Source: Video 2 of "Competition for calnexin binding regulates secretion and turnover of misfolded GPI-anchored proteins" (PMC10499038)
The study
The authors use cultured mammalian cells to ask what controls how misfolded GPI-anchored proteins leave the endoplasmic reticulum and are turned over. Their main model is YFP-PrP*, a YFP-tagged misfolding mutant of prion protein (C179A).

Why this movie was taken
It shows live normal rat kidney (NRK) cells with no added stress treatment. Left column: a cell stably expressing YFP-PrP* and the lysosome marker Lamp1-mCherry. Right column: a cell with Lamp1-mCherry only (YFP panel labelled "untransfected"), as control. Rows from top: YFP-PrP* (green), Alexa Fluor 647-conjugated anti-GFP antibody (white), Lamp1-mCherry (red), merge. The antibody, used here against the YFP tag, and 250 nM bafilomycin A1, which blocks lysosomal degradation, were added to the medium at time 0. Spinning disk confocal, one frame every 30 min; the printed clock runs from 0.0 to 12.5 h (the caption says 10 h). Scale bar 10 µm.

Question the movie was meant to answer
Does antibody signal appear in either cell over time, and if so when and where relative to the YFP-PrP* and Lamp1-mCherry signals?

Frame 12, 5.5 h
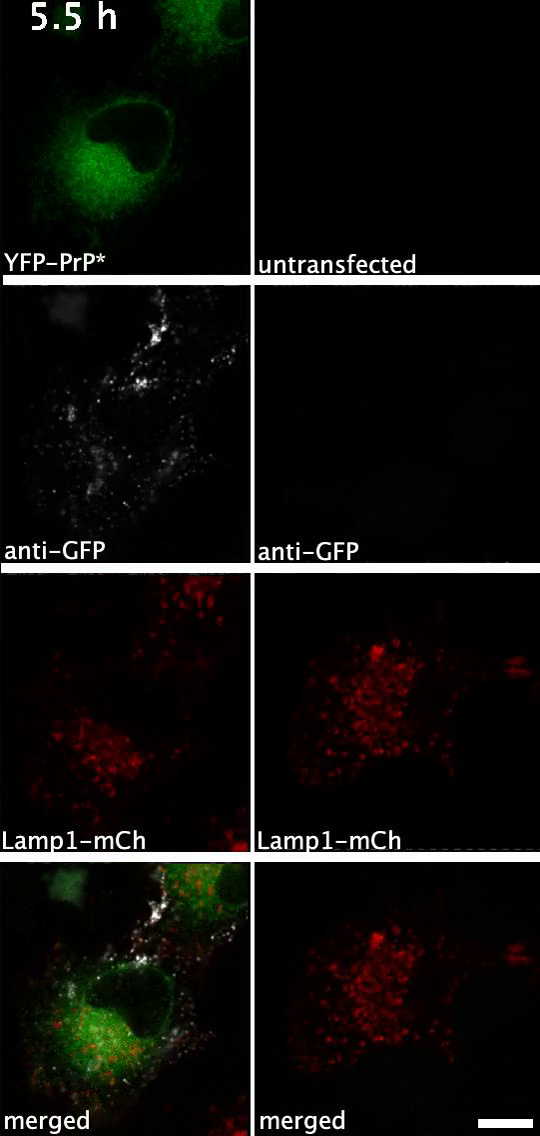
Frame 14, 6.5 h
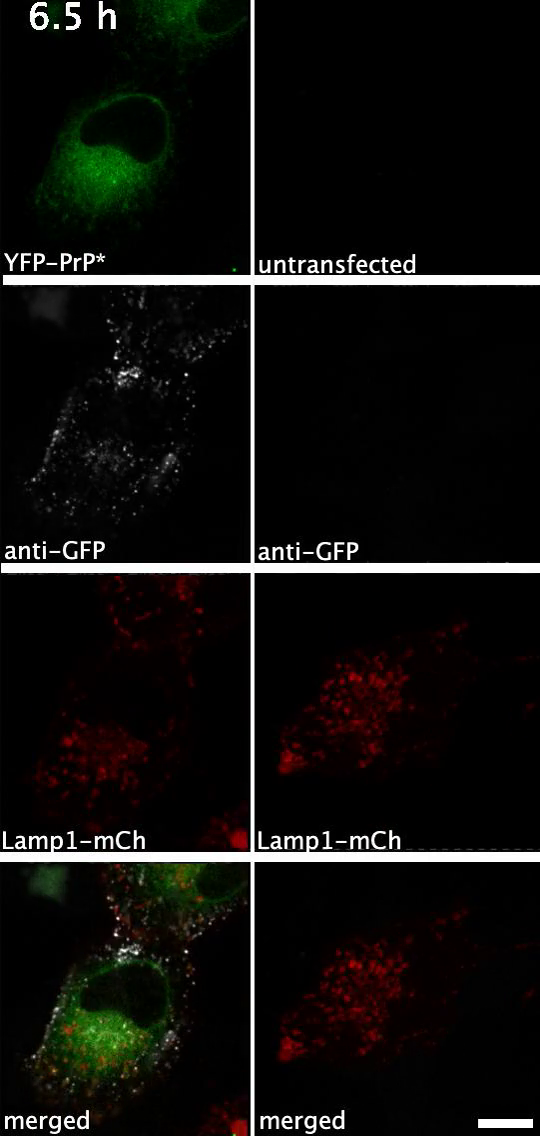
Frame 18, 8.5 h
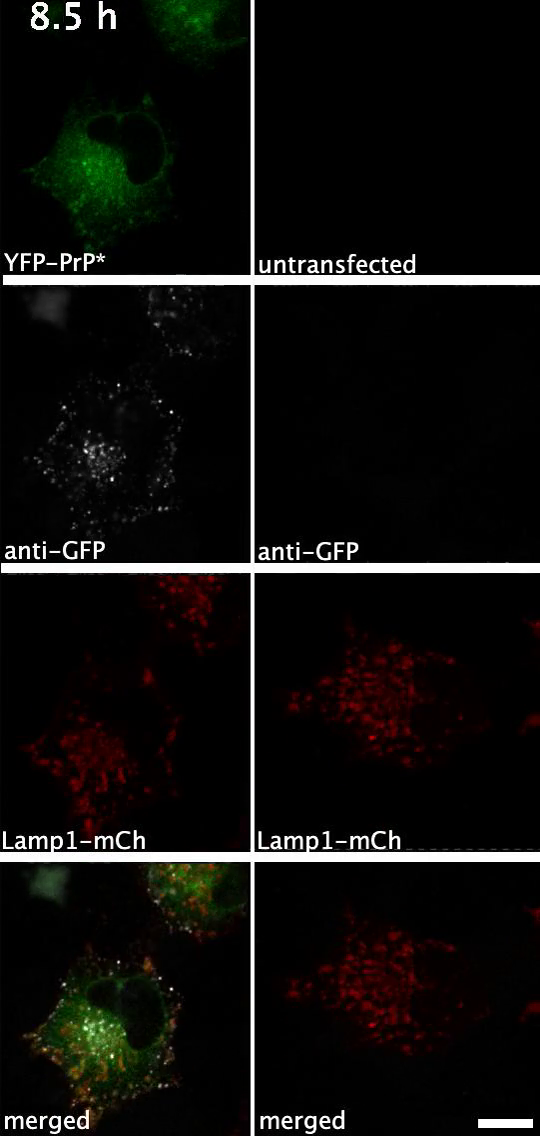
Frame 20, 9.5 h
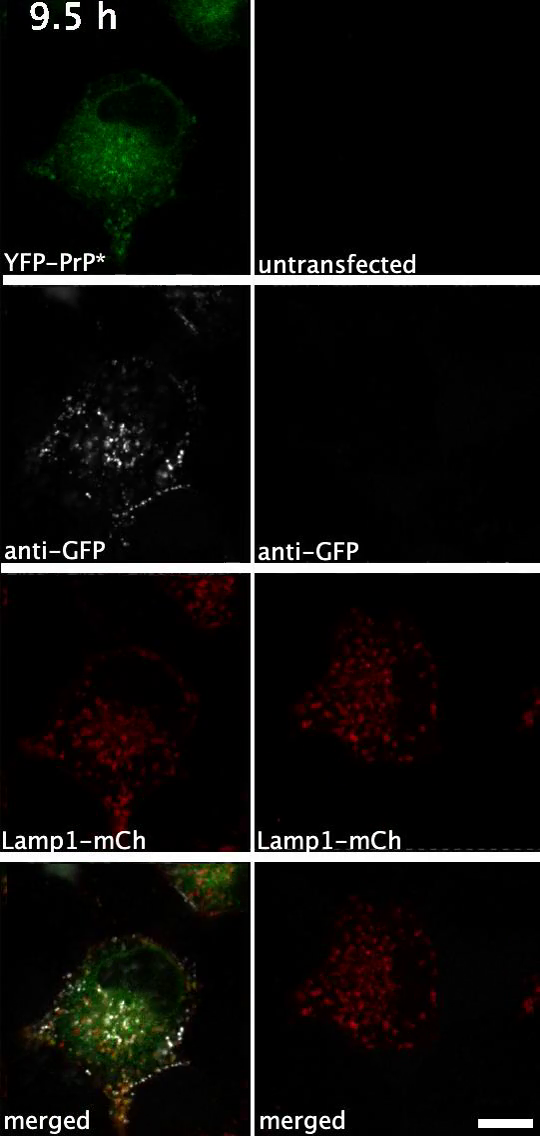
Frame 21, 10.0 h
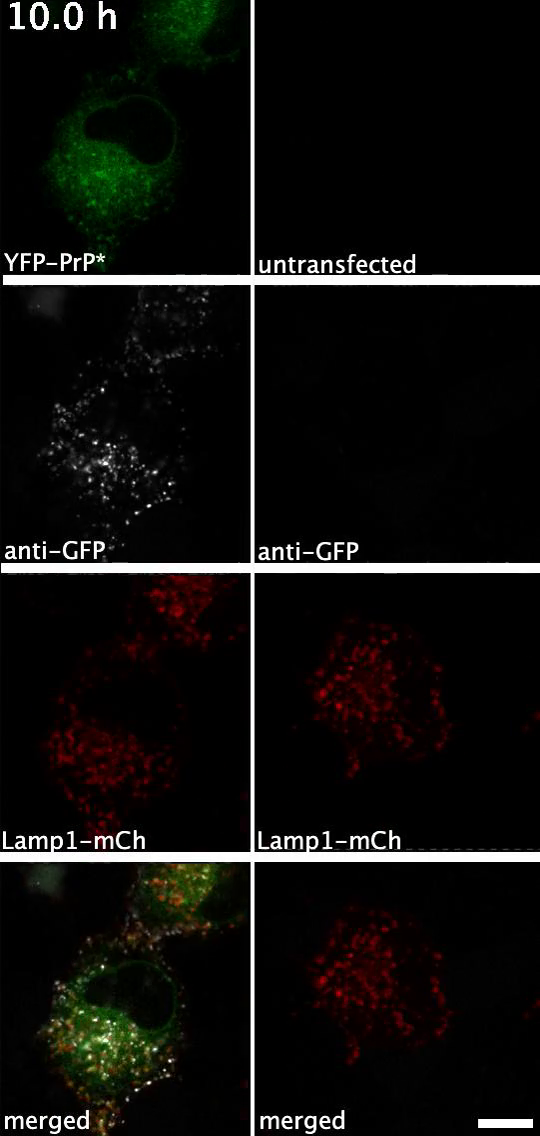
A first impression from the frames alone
Captured protein gathers in a juxtanuclear compartment for hours before it clearly matches Lamp1-mCherry. Seen: antibody puncta form a persistent compact cluster within the densest YFP-PrP* from 6.5 h. Many of the brightest do not match individual Lamp1-mCherry structures until overlap rises around 9.5-11.5 h. Inference: surface-captured PrP* may pause in recycling endosomes or travel back to the TGN/Golgi before lysosomes. Antibody crosslinking or bafilomycin-blocked endosome maturation could also create the stop.

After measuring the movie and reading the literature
Captured prion mutant clusters before matching lysosome marker
In the one cell filmed, antibody carried in by a misfolded prion protein collects beside the nucleus from about 7 hours and overlaps the lysosome marker only partly until about 9.5 hours; the cause of this lag was not tested.

What cannot be tested comes first. These movies have no endosome or TGN marker alongside the antibody, no uptake without bafilomycin, no Fab and no pulse-chase. The compartment, the dwell time and the cause are therefore open.

What is seen, in 1 of 1 expressing cell, is this. Misfolded YFP-PrP* reaches the surface, picks up antibody and is taken in. The antibody gathers in the YFP-dense area beside the nucleus: its share of cell signal rises from about 0.2 at 4.5-6.5 h to 0.38-0.49 from 8 h, with a firm onset at 7-8 h rather than 6.5 h. The untransfected panel stays dark.

Its match to Lamp1 is weak at 6.5-8.5 h (mean correlation 0.14-0.30 over five region definitions) and stronger at 9.5-12.5 h (0.34-0.53). The early match already beats displaced images in 4 or 5 of 5 frames, so overlap is partial, not absent. Spot counts agree but their ranges touch. Compression blurs red more than the other channels. A simulated full match still scores above the observed values, although the H.264 test was sharper than the real red channel, and YFP degraded by JPEG drops to Lamp1-like values.

Several results speak against a special stop. The Lamp1 match rises in the periphery too, and antibody-YFP correlation also rises, so part of the change may be puncta contrast. Antibody was present throughout, so a standing cluster does not show that any molecule waits for hours. In Video 3, the only other uptake movie, antibody gathers beside the nucleus (1 of 1) but Lamp1 overlap is above chance as it arrives, at 90-130 min, with a modest later rise; the hours-long lag is seen in 0 of 1. That cell also had DNJ.

I favour ordinary endosomes moving inward and gradually gaining Lamp1, perhaps slowed by bafilomycin (about 55%, inference). The nearest paper opened reports such slowing for EGFR. A recycling endosome or TGN station fits the position, since Video 4's Golgi marker lies in the same area, but Lamp1 is dense there too.

The paper reports uptake from 30 min and accumulation over 10 h, and Fig. 6B shows 0 and 10 h; I found no mention of the cluster or of Lamp1 timing in Fig. 6, Fig. 4G, Fig. S5 or the passages read. What is left as new is small: a similar lag, in one cell, for a misfolded GPI-anchored protein. A marker experiment would be needed to say more.

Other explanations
1. Under-measured early overlap, from red-channel compression, Lamp1 haze, motion between exposures and a single plane (about 25% as the main cause). For: blocky red channel; JPEG-degraded YFP falls to Lamp1-like values; antibody-YFP match rises too. Against: simulated full match scores above the observed values; the rise holds in five of five region definitions. Motion and 3D overlap cannot be tested here.
2. Recycling endosome or TGN/Golgi residence (about 10%). For: the Golgi marker of Video 4 lies in the densest YFP beside the nucleus in the three cells shown, and the cluster is there. Against: Lamp1 vesicles are there too; position does not identify a compartment; no marker was imaged.
3. Antibody crosslinking altering sorting (about 7% as main cause). For: a polyclonal IgG was used. Against: nothing measured; no Fab control.
4. Cell contraction, focus or display scaling creating the cluster (about 3%). Against: mask area 14,100-17,800 px at 6.0-8.5 h with no steady fall; the density ratio is within-frame, so brightness scaling cancels. Slow focus change is not excluded.

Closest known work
NEAREST: PMC12563051 (opened in passages): bafilomycin slows EGFR entry to and exit from early endosomes and shifts passage through Rab7, CD63 and Lamp1 to later times. Same: juxtanuclear gathering and late Lamp1 arrival under bafilomycin. Different: EGFR with markers, in HeLa, A549 and stromal cells, over minutes to hours. Left as new: only that a similar lag is seen in one cell for antibody-labelled misfolded PrP*.
PMC4121523 (opened in passages): same mutant in NRK cells; antibody uptake with stress and leupeptin, arrival in lysosomes; bafilomycin hampers efflux through the Golgi yet cargo reaches lysosomes by 2 h; no long antibody/Lamp1 time course, steady-state uptake 'data not shown'.
PMC6541436 (opened in passages): at least 85% of PrP* passes the surface before lysosomes; no endosomal dwell found in the passages read.
PMC12052135 (opened in passages): same antibody plus bafilomycin assay with thapsigargin; uptake scored, compartments not, in the passages read.
PMC8694590 (opened in passages): PG14 PrP in neuronal axons in Rab5, Rab11, Rab7 and LAMP1 compartments; surface-labelled PrP with LAMP1 after 2 h.
PMC2773931 (opened in passages): PrP endocytosis and glypican-1, not this question. PMC13408501 and PMC2728541: abstracts only, GPI-anchored proteins in recycling or GEEC endosomes.

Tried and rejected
Displaced-image background, random and Lamp1-peak placement, panel registration and ~1 px channel correction: the late rise survives. Five region definitions, YFP- or Lamp1-based: it survives in all. JPEG and H.264 simulations: compression weakens the match but is not shown to explain it. My earlier statement that Video 3 shows no rise was too strong: it shows early overlap and a modest later rise. In Video 3 with the brightest-YFP region, correlation was near zero at 40-80 min, when little antibody was there (density 0.47); the Lamp1-based regions gave 0.24-0.25. A check failed on panel geometry and was redone. Eight searches found no paper with this exact lag. The cropped neighbour cell was not measured.

